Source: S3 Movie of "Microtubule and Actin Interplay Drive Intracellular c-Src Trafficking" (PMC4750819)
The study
The authors use live confocal imaging and biochemistry in cultured cells to ask how vesicles carrying the tyrosine kinase c-Src are moved, and what microtubules and actin each contribute. They compare untreated cells with cells whose microtubules are depolymerised by nocodazole.

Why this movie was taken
It is the nocodazole-treated case. A rat aortic smooth muscle cell (A7r5) expresses GFP-Src (green, marks c-Src, including on vesicle membranes) and RFP-cortactin (red, used as a marker of polymerising actin). It was treated with 2.5 µg/ml nocodazole for 2 hours. Single confocal plane, spinning disk, one cropped region in one panel; no untreated cell is shown here. One frame every 5 s for 5 min; the printed clock runs from 00:00 to 05:00 (min:s). No scale bar is visible in the frames seen. White and yellow arrows mark two sites chosen by the authors.

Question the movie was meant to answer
In a cell without intact microtubules, where is the cortactin signal relative to the GFP-Src vesicles, and how do the two behave over time?

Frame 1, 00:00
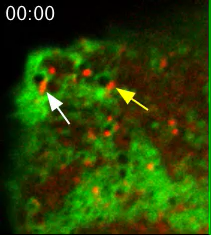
This smooth muscle cell moves c-Src on membranes. The kinase is anchored by an N-terminal lipid, so it sits on the cytoplasmic face of the plasma membrane and of endosomes, and trafficking helps set where it can phosphorylate its targets. In other cells, microtubule motors carry such vesicles over long distances, while Arp2/3-branched actin shapes, tethers or pushes them locally. Cortactin binds Arp2/3 and stabilises those branches, and is itself a Src substrate, so its patches report probable sites of actin assembly. After two hours in nocodazole the microtubule tracks should be largely gone, although nothing here labels them; the test is what actin does with the vesicles that remain.

At the start, GFP-Src is concentrated along the cell margin and in a reticulate pattern deeper in, where it surrounds small round unlabelled spaces, probably vesicle lumens. Cortactin is gathered into discrete puncta, not spread evenly around these vesicles. At both arrows it lies against one side of such a space: an elongated patch at the white arrow, and a compact one at the yellow arrow near a bright GFP-Src cluster. Other puncta have no obvious vesicle in this plane. One-sided actin could push a vesicle or merely hold it; a single frame cannot tell.

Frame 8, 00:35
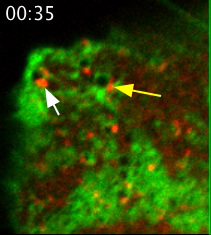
Actin on these vesicles appears to be remodelling quickly while moving at least one of them slowly: cortactin changes shape within seconds. At the white arrow, the elongated patch becomes a broader, compact one by about 20 s, still against the same vesicle. A second, initially separate punctum draws close to another part of its edge, so cortactin now contacts the vesicle at two places. The lumen shifts steadily toward and along the cell margin, almost directly away from the main patch, by about 0.4 of its width in 35 s, and the patch follows close behind. At the yellow arrow, the patch changes shape but keeps to one side of an almost stationary vesicle.

Deeper in, several puncta around a small GFP-Src-rimmed vesicle give way to one dominant patch, by merging or by unequal gain and loss; this plane cannot distinguish them. The punctum between the arrows also borders a lumen, so one-sided contact is commoner than I first suggested.

Branched actin probably turns over here. At the white arrow, slow pushing fits the direction of movement, though a patch passively trailing a vesicle moved by something else would look the same. There is no long comet tail. At the yellow arrow, tethering or balanced forces fit better.

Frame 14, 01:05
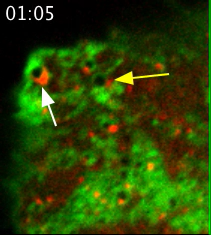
Cortactin at the white arrow consolidates into one asymmetric cap. The two contacts join within about 10 s, and by 01:05 the combined patch curves around the vesicle's inner side, opposite the GFP-Src-rich cell margin. The lumen keeps moving slowly along the margin, by about 0.3 of its width in these 30 s, and the cap keeps pace. If this is branched actin growing against the membrane, it could be pushing the vesicle, but the larger cap brings no clear gain in speed, so the cortex may resist it or the actin may simply be following.

The vesicle at the yellow arrow takes a different course: its cortactin lengthens along one side by about 00:50, then falls to less than half by 01:05 without leaving that side. The vesicle begins to drift slowly away from that side from about 00:55, by about a fifth of its lumen width, so losing cortactin brings no escape but may loosen a hold. The patch on the vesicle between the arrows fades more deeply, almost disappearing at 01:00, then begins to return beside the same lumen.

Two patches therefore fade while the white-arrow cap grows and then holds, suggesting local control of actin assembly, perhaps by Src itself, rather than a cell-wide rise or fall.

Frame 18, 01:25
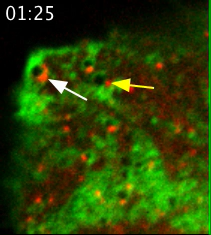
Cortactin keeps reorganising along the vesicles' surfaces, without carrying them far. At the white arrow the broad cap thins into a crescent along the vesicle's inner flank, as though branched actin were being lost from its outer side or redistributed along the membrane, and the lumen stays beside the cell margin. On the vesicle between the arrows, cortactin recovers to its earlier strength within about 15 s of its low point, and the patch swings part-way around the rim as the lumen shifts slightly the other way. The vesicle may be rolling, or actin may be assembling at one end of the patch and disassembling at the other.

At the yellow arrow the dimmed, elongated patch condenses into a compact punctum on the same side. Its total signal hardly changes, so this is compaction rather than renewed recruitment. Deeper in, cortactin builds up beside a small GFP-Src-rimmed vesicle, while new puncta appear nearby without an obvious vesicle and another fades. This supports local, asynchronous turnover, although movement through the confocal plane could contribute.

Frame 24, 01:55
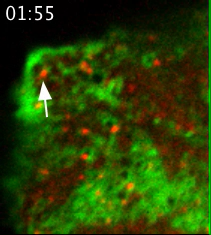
The cortactin signal now falls at both marked vesicles, probably for different reasons. At the white arrow, the crescent shortens steadily to a compact punctum by 01:55. The GFP-Src-bordered space beside it becomes less distinct but persists, and faint cortactin begins to spread over it. The vesicle has therefore probably tilted or moved partly out of the plane, taking some of its actin with it, so the loss may be smaller than it looks. Nothing points to fusion with the plasma membrane.

At the yellow arrow, the punctum stretches and dims by 01:40, then nearly disappears, so its condensation was not a recovery. This vesicle was almost still while its patch was strong, and since fading began at about 00:55 it has crept about half a lumen width away from the patch's side. Cortactin loss has not set it free to travel, so something else also restrains it, but a patch that partly tethered it remains possible.

Between them, the patch elongates from about 01:45 and becomes two-lobed as that lumen disappears from view. New puncta brighten in the Src-rich margin and deeper in, so actin assembly probably continues locally while individual patches disassemble.

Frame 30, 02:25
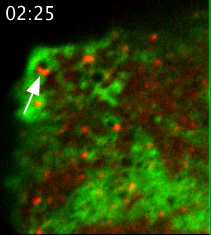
The white-arrow vesicle swings along the cell margin past its cortactin, which rebuilds as a cap. The compact punctum stays almost fixed in the cell until about 02:10, while fainter cortactin lies over the GFP-Src-bordered space. That fainter part sharpens on the margin-facing side, and by 02:20–02:25 the two join into a crescent cupping a distinct lumen. The space stays traceable throughout, so this is probably the same vesicle turning or tilting through the plane rather than a new arrival. The lumen advances along the margin by about half its width or a little more in 30 s. It moves sideways relative to the patch, so a simple push away from the cap does not explain this step; rotation or drag past an anchored patch fits better.

The neighbouring two-lobed patch extends toward the margin by 02:00–02:05, then loses its inner part and condenses. This short advance could reflect assembly ahead and disassembly behind, but no clear lumen shows that a vesicle moved with it.

The vesicle formerly marked by the yellow arrow stays put in this interval with little cortactin, further evidence that something else can hold it, perhaps crowding or unlabelled cytoskeleton.

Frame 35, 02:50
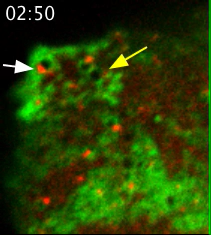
Cortactin is shifting around the white-arrow vesicle rather than leaving it. The crescent slides from the inner flank toward the margin-facing side and, from about 02:40, condenses into a wedge, while the lumen moves slightly inward, by less than its own width. Shifting assembly and disassembly along the membrane, or vesicle rotation, could explain this. The opposite displacements fit a weak push by branched actin, but the step is too small to exclude passive wobble.

Beneath the neighbouring patch, a small GFP-Src-rimmed lumen becomes visible from about 02:35. That patch may therefore have stayed on a vesicle hidden from this plane, although a newly arriving vesicle is possible; cortactin now caps its margin-facing side.

The yellow arrow returns to a vesicle with only faint cortactin on its inner side, so renewed recruitment is not yet clear. Elsewhere, one punctum deeper in fades by 02:35 while the small vesicle beside it keeps its patch, again indicating local turnover.

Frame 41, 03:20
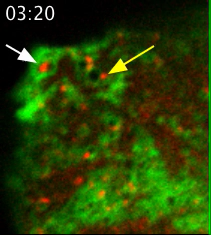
Actin assembly has probably restarted on the yellow-arrow vesicle. Cortactin there brightens from about 03:00, forms a compact punctum by 03:05 and stays to 03:20. It lies on the same flank as before, about 30° further round the rim, so a preferred region of membrane or its surroundings may be reused, though not clearly the same spot. The lumen had crept nearly one width since the old patch began to fade, and now almost stops. Recruitment therefore does not drive transport here, and may help to hold the vesicle.

The neighbouring vesicle extends its cortactin cap from about 03:05 down the flank facing the yellow-arrow vesicle, making a crescent by 03:10–03:20. Its lumen shifts slightly the opposite way, as a weak push would predict, though rotation fits too.

At the white arrow, cortactin rounds up by 03:10 and advances inward, while the clear part of the lumen narrows to a dark strip on its inner side. The GFP-Src-bordered space becomes elongated and contains both, with cortactin filling its margin-facing part. The vesicle may have been displaced or squeezed inward by the growing patch, or tilted so that its cap is seen face-on. Deeper in, one vesicle's patch dims as puncta elsewhere brighten, so turnover remains asynchronous.

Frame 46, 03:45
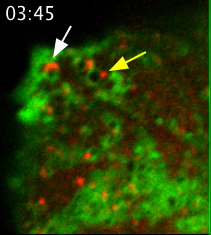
Cortactin on the white-arrow vesicle spreads into a cap that travels around the membrane, and the vesicle moves deeper into the cell. The compact patch opens into a curved band by 03:30 and arches over a GFP-Src-rimmed lumen at 03:35. This lumen is only about two-thirds as wide as at the start, so the vesicle may be cut nearer its pole, may have become smaller, or may be a second one; its identity is least certain here. By 03:40–03:45 the cap has flattened and swung about a quarter-turn around the rim since 03:20, while the lumen has moved inward, opposite the cap, by roughly its present width. A rotating vesicle would do this, as would branched actin assembling at the leading end of the band and disassembling behind; the inward shift again fits a push.

The other two vesicles keep their cortactin on the same side. The middle one's crescent condenses by 03:25, and the yellow-arrow punctum persists beside a stationary lumen, so this second episode of recruitment has now lasted about 40 s without transport. Elsewhere, one punctum dims and partly recovers while another brightens near the Src-rich margin, so turnover remains local.

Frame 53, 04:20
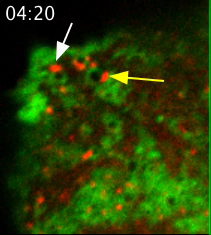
Cortactin now redistributes around the middle vesicle, where actin assembly appears to spread. From about 03:55 its patch extends from the flank facing the yellow-arrow vesicle onto the inner side, and by 04:10 it has split into two patches flanking the lumen. By 04:20 the inner one dominates and the other is reduced to small puncta. The lumen shifts slightly toward the margin, away from most of the cortactin, as a weak push predicts, though membrane rotation or local drag could also do this.

At the white arrow, cortactin gathers into a compact oval cap on the margin-facing side, while cap and GFP-Src-rimmed lumen travel inward together, the lumen by about its present width, mostly before 04:10. This is one of its longest steps so far, and the cap stays behind it, as a push or a passively trailing patch would both predict. A second lumen without a distinct cortactin patch shows nearer the margin at 04:05. The yellow-arrow punctum dims around 03:55–04:00, then brightens and lengthens along the same flank, yet its lumen stays put; even a strengthened patch does not guarantee movement.

Deeper in, one bright punctum fades while another lengthens beside its small vesicle, so turnover remains local.

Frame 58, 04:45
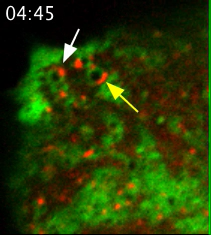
Actin assembly on the white-arrow vesicle appears to change direction again, and the vesicle changes course with it. The compact margin-facing cap spreads over the lumen as a dimmer arch by 04:30. Its far end dominates by 04:35–04:40, and by 04:45 cortactin is one patch on the flank facing the middle vesicle. The lumen's inward travel ends and it moves sideways by about half its width, away from that patch. Displacement opposite a repositioned cap fits a weak push whose direction keeps shifting, which would explain a long, curving path with only modest net transport; vesicle rotation remains possible.

On the yellow-arrow vesicle, the straight patch lengthens and bends into a crescent by 04:45, following the membrane as surface-attached actin should. The lumen still barely moves, so greater coverage alone does not propel it.

The middle vesicle's inner patch rounds up beside a clearer lumen while its smaller puncta dim. A new punctum appears deeper in from 04:30, so turnover remains local.

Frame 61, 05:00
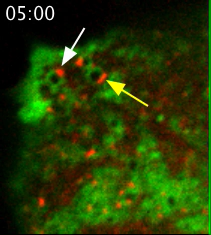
Actin stays polarised on all three vesicles to the end, changing shape without carrying any of them far in this interval. At the white arrow, cortactin stays a compact patch but shifts slightly toward the margin-facing side, while the lumen, now ringed clearly by GFP-Src, edges inward. That again fits a weak push, or slight rotation. Closer to the margin, a second lumen is clear again by 05:00 with no obvious cortactin, so a prominent patch is not a constant feature of these vesicles.

The yellow-arrow crescent shortens and straightens after 04:50 beside a stationary lumen. The middle vesicle keeps its main patch as its smaller puncta dim, and a distant punctum deeper in the cell fades.

Over five minutes, cortactin has sat on one side of GFP-Src vesicles, come and gone, and repositioned. Local actin assembly thus probably persists without intact microtubules. The white-arrow vesicle, if it is one throughout, winds along a path of about four lumen widths to end about one and a half from its start; the yellow-arrow vesicle ends about one width away. With no untreated cell here, the movie alone cannot show that microtubule loss causes this short-range, wandering movement.

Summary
The cell keeps c-Src on its margin and on vesicle membranes, seen as GFP-Src around dark lumens, while cortactin marks probable branched-actin assembly in patches. At 00:00 the patches already sit on one side of several vesicles. At the white arrow, cortactin forms an inner cap by 01:05, shrinks to a punctum by 01:55 as the vesicle probably tilts in the plane, forms a crescent by 02:25, faces the margin at 02:50, arches over the lumen at 03:45 and lies on a further flank at 05:00. The lumen first creeps along the margin, then turns into the cell. Its curved path is about four lumen widths long and ends about one and a half from its start, if it is one vesicle throughout; that is least certain around 03:20–03:45, when the lumen reappears smaller. At the yellow arrow, cortactin nearly disappears by 01:55 and returns on the same flank by 03:05. This lumen drifts nearly its own width, almost all between 00:50 and 02:50, while cortactin is weakening or scarce, and hardly moves when the patch is strong. Actin probably turns over locally and goes with slow, short, wandering movement, without long-range transport.

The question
The movie answers where and when clearly, and why only partly. Cortactin lies at one edge of GFP-Src-rimmed lumens, not around them evenly (both arrows, 00:00, 01:25, 03:45, 05:00). Over time it disappears, returns and, on the white-arrow vesicle, changes side repeatedly, while the vesicles stay in the same small region. The white-arrow lumen usually moves away from its cap (00:00–00:35, 03:20–03:45, 04:20–05:00), as a push predicts, but slides sideways past it around 01:25–02:25. In other cells, N-WASP-driven vesicles move with an actin comet behind them (PMC2921345); here the cap is often behind but there is no long tail, and a passively trailing patch would look similar. Rotation, drag or focal drift could contribute. Microtubules are not labelled and no untreated cell is shown, so the movie cannot say whether their loss causes the side-switching or confinement. Cortactin stabilises Arp2/3 branches (PMC11102864), so it is only an indirect marker of polymerisation.

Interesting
1. The white-arrow patch progresses around the rim by about three-quarters of a turn from 01:40 to 05:00, with pauses and small reversals, and its lumen's path curves the same way. Off-centre actin force might turn the vesicle, or assembly might travel around a non-rotating membrane. I am moderately sure of the progression, but have only one vesicle. Bleaching a mark in the GFP-Src rim might separate the two if membrane diffusion is slow; 3D imaging and Arp2/3 inhibition would help.

2. The yellow-arrow vesicle drifts while its cortactin is weak and stands still while it is strong (before 00:50 and after 03:05), the opposite of simple propulsion. A strong patch might tether it, or the vesicle may simply have reached an obstacle. Cortactin returns after a gap of about a minute on the same flank, some 30° further round, so a lasting membrane region or a neighbour could seed actin. Confidence is low to moderate, from one cycle. Imaging Arp2/3 activators and active Src through many such cycles would test it.

3. Some lumens lack obvious cortactin, including one deep in the cell (02:50–05:00) and one near the margin (04:05 and 05:00). They may differ in maturity or Src activity, or have caps out of plane. Confidence is low. Z-stacks with Rab markers and a Src inhibitor could distinguish these.

